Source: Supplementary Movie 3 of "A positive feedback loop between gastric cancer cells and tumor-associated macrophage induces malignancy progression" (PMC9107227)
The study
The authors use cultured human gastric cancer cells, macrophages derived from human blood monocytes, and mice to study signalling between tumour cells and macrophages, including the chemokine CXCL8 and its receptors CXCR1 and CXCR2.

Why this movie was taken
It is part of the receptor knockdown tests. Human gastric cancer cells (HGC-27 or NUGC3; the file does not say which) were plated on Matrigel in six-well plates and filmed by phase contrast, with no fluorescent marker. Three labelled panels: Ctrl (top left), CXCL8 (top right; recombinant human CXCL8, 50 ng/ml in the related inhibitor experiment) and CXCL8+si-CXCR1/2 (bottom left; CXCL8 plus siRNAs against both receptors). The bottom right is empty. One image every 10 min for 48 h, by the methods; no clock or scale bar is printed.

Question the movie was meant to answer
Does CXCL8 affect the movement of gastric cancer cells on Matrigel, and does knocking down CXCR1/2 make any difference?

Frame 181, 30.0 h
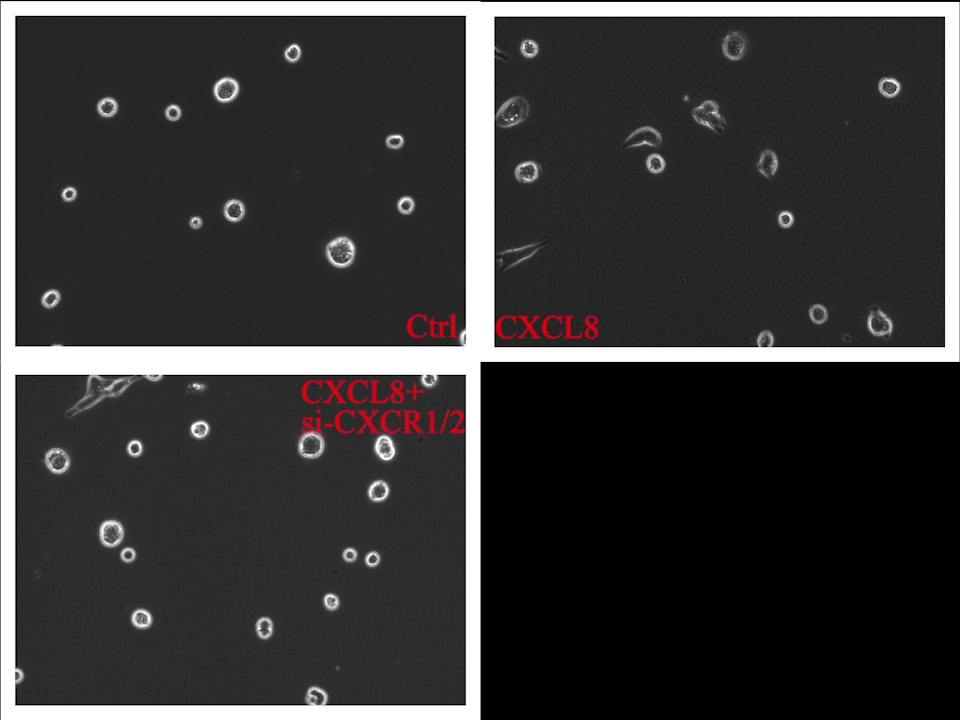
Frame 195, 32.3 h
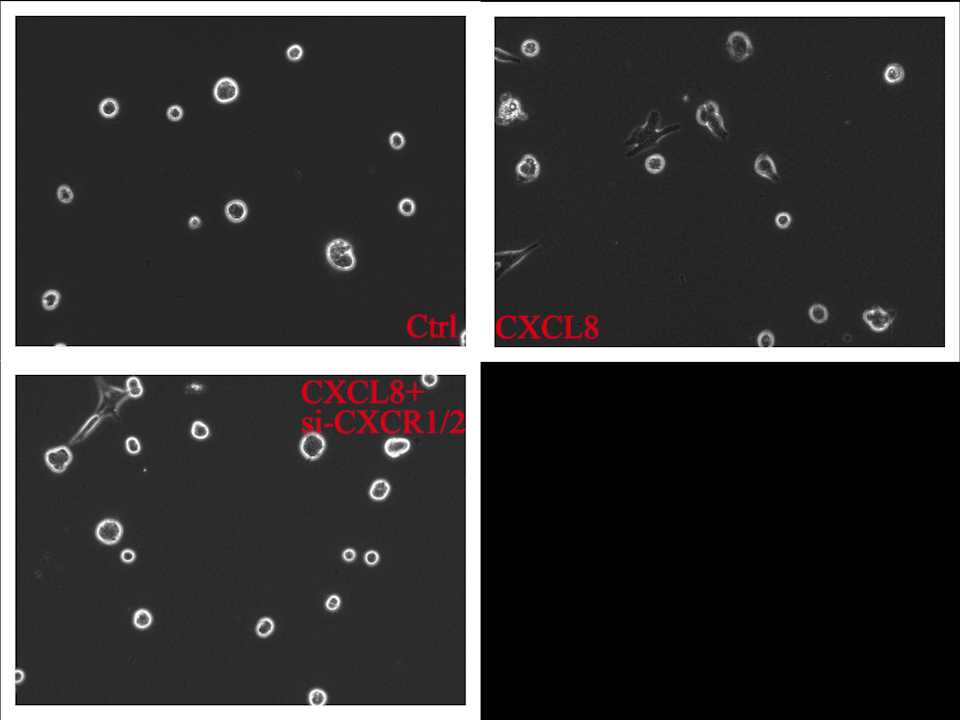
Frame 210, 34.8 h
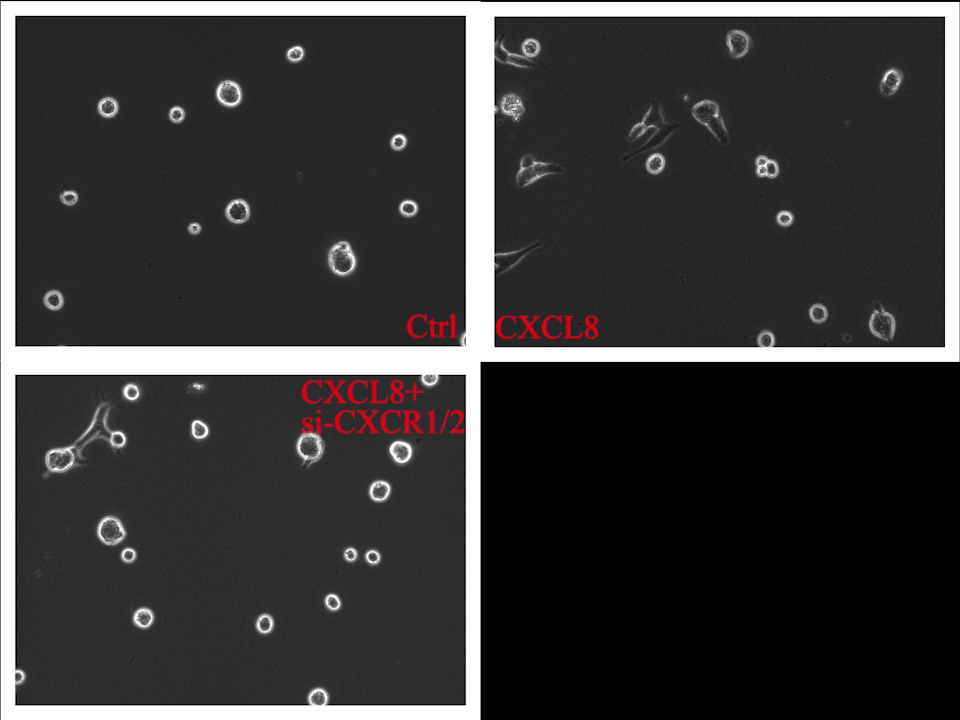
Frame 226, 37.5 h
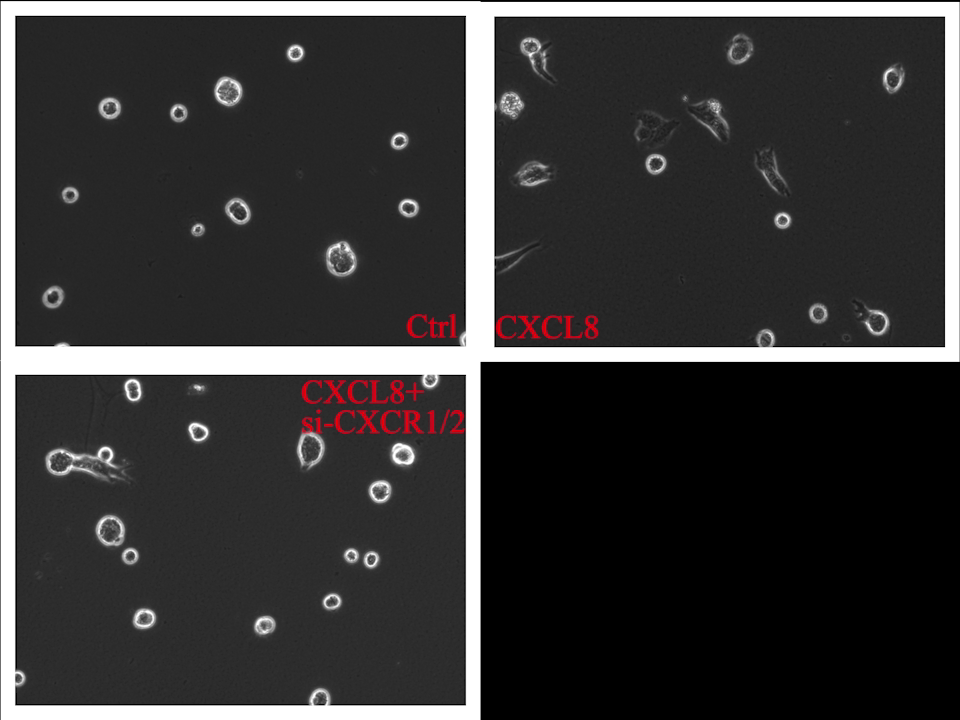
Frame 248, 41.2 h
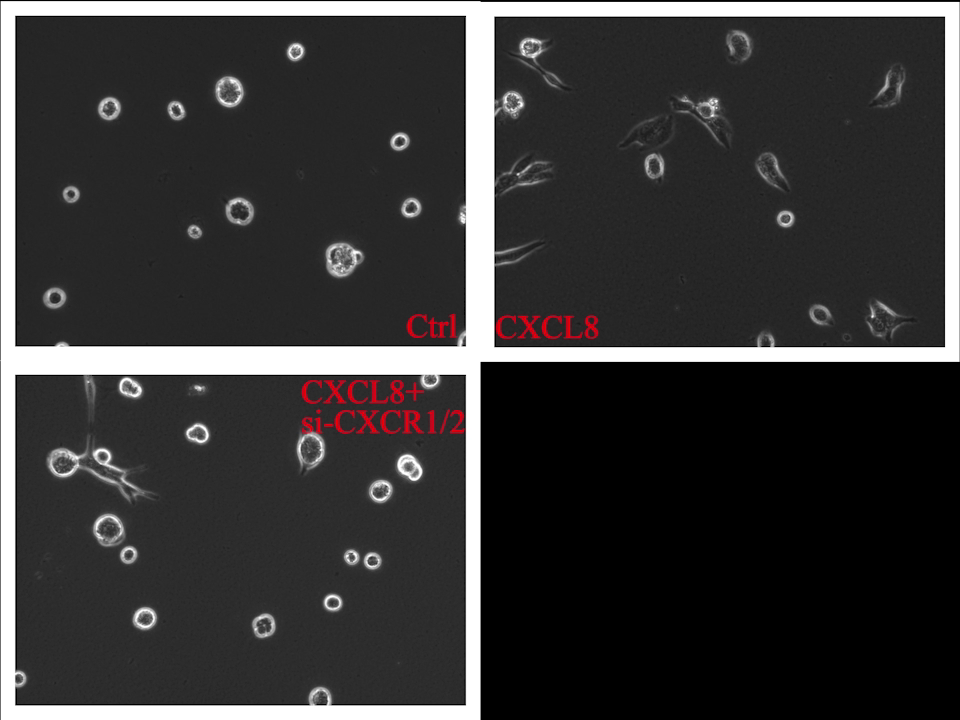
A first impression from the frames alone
Protrusions of spread cells repeatedly end on isolated round cells. Seen: in the sparse knockdown field the branched group contacts a round cluster (about 31.5 h), then a small round cell (about 33 h), then sends a new front to another large round unit and its small neighbour (about 43-44 h). The last small cell tapers toward the front. In the CXCL8 field, cells entering from the edge advance to a round cell, and the ragged spindle ends close to a small round cell by 46.5-48 h. Inference: cells may sense neighbours through gel strain or secreted cues, because several successive landings in a sparse field look more than accidental. Chance and selective attention remain serious alternatives. Receptor knockdown does not abolish the pattern.

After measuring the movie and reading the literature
Cancer cells touch round neighbours; aim is unproven
On a soft gel, one group of spread gastric cancer cells really does reach three round neighbours in turn, but about as many of its protrusions end on nothing, and a direction test across three movies, which missed two of those three landings, found no sign of aim.

The decisive test is missing. Whether protrusions aim at neighbours needs a direction test that also finds the landings one can see. Mine found 1 of 3, and no calls remain to improve it. Bead maps of the gel do not exist for this movie.

What is seen: in the knockdown panel one connected group of spread cells reaches three round units in turn, at f190-192, f198-202 and f262-264. These share one group and are not independent. Four other protrusions of that group end on nothing, so 3 of 7 land by my unblinded count. In the CXCL8 panel 2 of 9 named protrusions approach a round cell, and one of those only slides alongside it. The first reader's description of the landings holds; 'repeatedly' is selective.

Across three movies, 63 tip tracks had a mean angle to the nearest neighbour of 80.8 degrees against 84.5 by chance, and 8 pointed at a neighbour against 13.1 expected. Nine tracks are false; the remaining 54 give 8 against about 11.7. Twenty tips within 8-40 px had a lower mean angle (60 against 76, p=0.066) but no excess of hits. The lead tip was 33 degrees off its later target when first detected. Neither of the two other testable movies showed aim.

Gel strain has mixed support. One speck near the group moved 1.5-2 px toward it, after but not before the first landing; distant specks vary by about 1 px. A blob moved 6 px toward the group and partly recoiled. One small cell moved 6.5 px toward the branch before contact; the second small cell did not until f260, just before contact. Control round cells stray up to 7 px, and pooled movement toward spread cells was nil over 469 samples, even away from them in the main CXCL8 panel. Pulling is plausible in this group; steering by it is untested.

The paper's Supplementary Fig. 2 shows this experiment as tracks, distances and receptor message, and Fig. 3 the inhibitor version. None shows direction, contact or gel strain. Knockdown was partial, so contacts in that panel do not show receptor independence. The nearest paper opened reports traction-dependent directed migration and branching of smooth muscle cells on Matrigel with collagen. What is left as new is one group of gastric cancer cells doing something similar in appearance, without a mechanism.

I judge chance meeting with adhesion and selective attention most likely (65 per cent, inferred), and gel-strain guidance 17 per cent.

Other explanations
(1) Guidance by gel strain, about 17 per cent; steering is untested. For (drift removed with six specks that move together): one speck (529,67) moves (-0.8,+1.3) px by f225 and (-0.8,+1.9) by f284, toward the group; a blob (390,202) moves 6.2 px toward the group by f192 and partly recoils; small cell 1 moves 5.1 px by f192 and 6.5 px by f196, toward the branch, before contact at f198-202. Against: the speck was still at the first landing (0.1 px at f192); other specks far from the group vary by about 1 px (571,336: 1.1 px; 615,238: up to 1.3 px before the group arrived); the cell at (428,201) moved only 1.4 px; small cell 2 showed no shift beyond its earlier wander until f260, just before contact; small cell 1 wandered about 2.5 px earlier; the cluster had moved 19 px earlier; control round cells show residuals up to 6.6-7.5 px; a cell at (619,141) drifted over 7 px. Pooled movement toward spread bodies was nil (469 samples, within 40 px -0.05 +/- 0.08, 40-80 px -0.03 +/- 0.12), and in the main CXCL8 panel it was away (-0.98 +/- 0.43, n=14); Additional file 9 CXCL8 gave +2.2 +/- 1.3 (n=4). That test excludes large steps.
(2) Secreted attractant, about 8 per cent: no reporter, no test. Knockdown is partial (about 0.3-0.4 mRNA left for the siRNAs named in the track panel), so the receptors are not excluded.
(3) Artefact, about 3 per cent: contacts are visible and fixed label pixels read 0.0 px shift.
(4) Other, about 7 per cent, such as tracks in the gel: untested.

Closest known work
Nearest: PMC9424768 (opened, passages): airway smooth muscle cells on Matrigel with 0.5 mg/ml collagen I migrate directionally and form branches, dependent on actomyosin, integrin beta1 and calcium channels; isolated on glass. Same: separate cells join on a soft gel. Differs: cell type, added collagen, perturbations, many cells. Left as new: only that one group of gastric cancer cells made 3 such contacts under CXCL8 with partial CXCR1/2 knockdown; no mechanism. PMC11118126 (opened, passages): same system, alpha-catenin and Piezo1. PMC6834294 (opened, passages): Matrigel patterning as a contractility assay, network scale. One search on gastric lines gave no match.

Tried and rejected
First tip detector: 32 tracks, 5 hits vs 5.74, missed every named landing; dropped. Second: found 1 of 3, and 9 of its 63 tracks are false; kept with that caveat. Displacements in a check (three near objects 5.5-6.9 px toward the group) did not hold as a general pattern: a fourth moved 1.4 px and the pooled test was nil. Most fiducials in a check were corners of the red label; used only as zero-shift controls. Tracking of the large unit is unreliable late (area jumps 510-892 px), so its 5-9 px shift is not used. The small cell's 18.6 px shift at f204 may be partly merging of its outline with the branch.

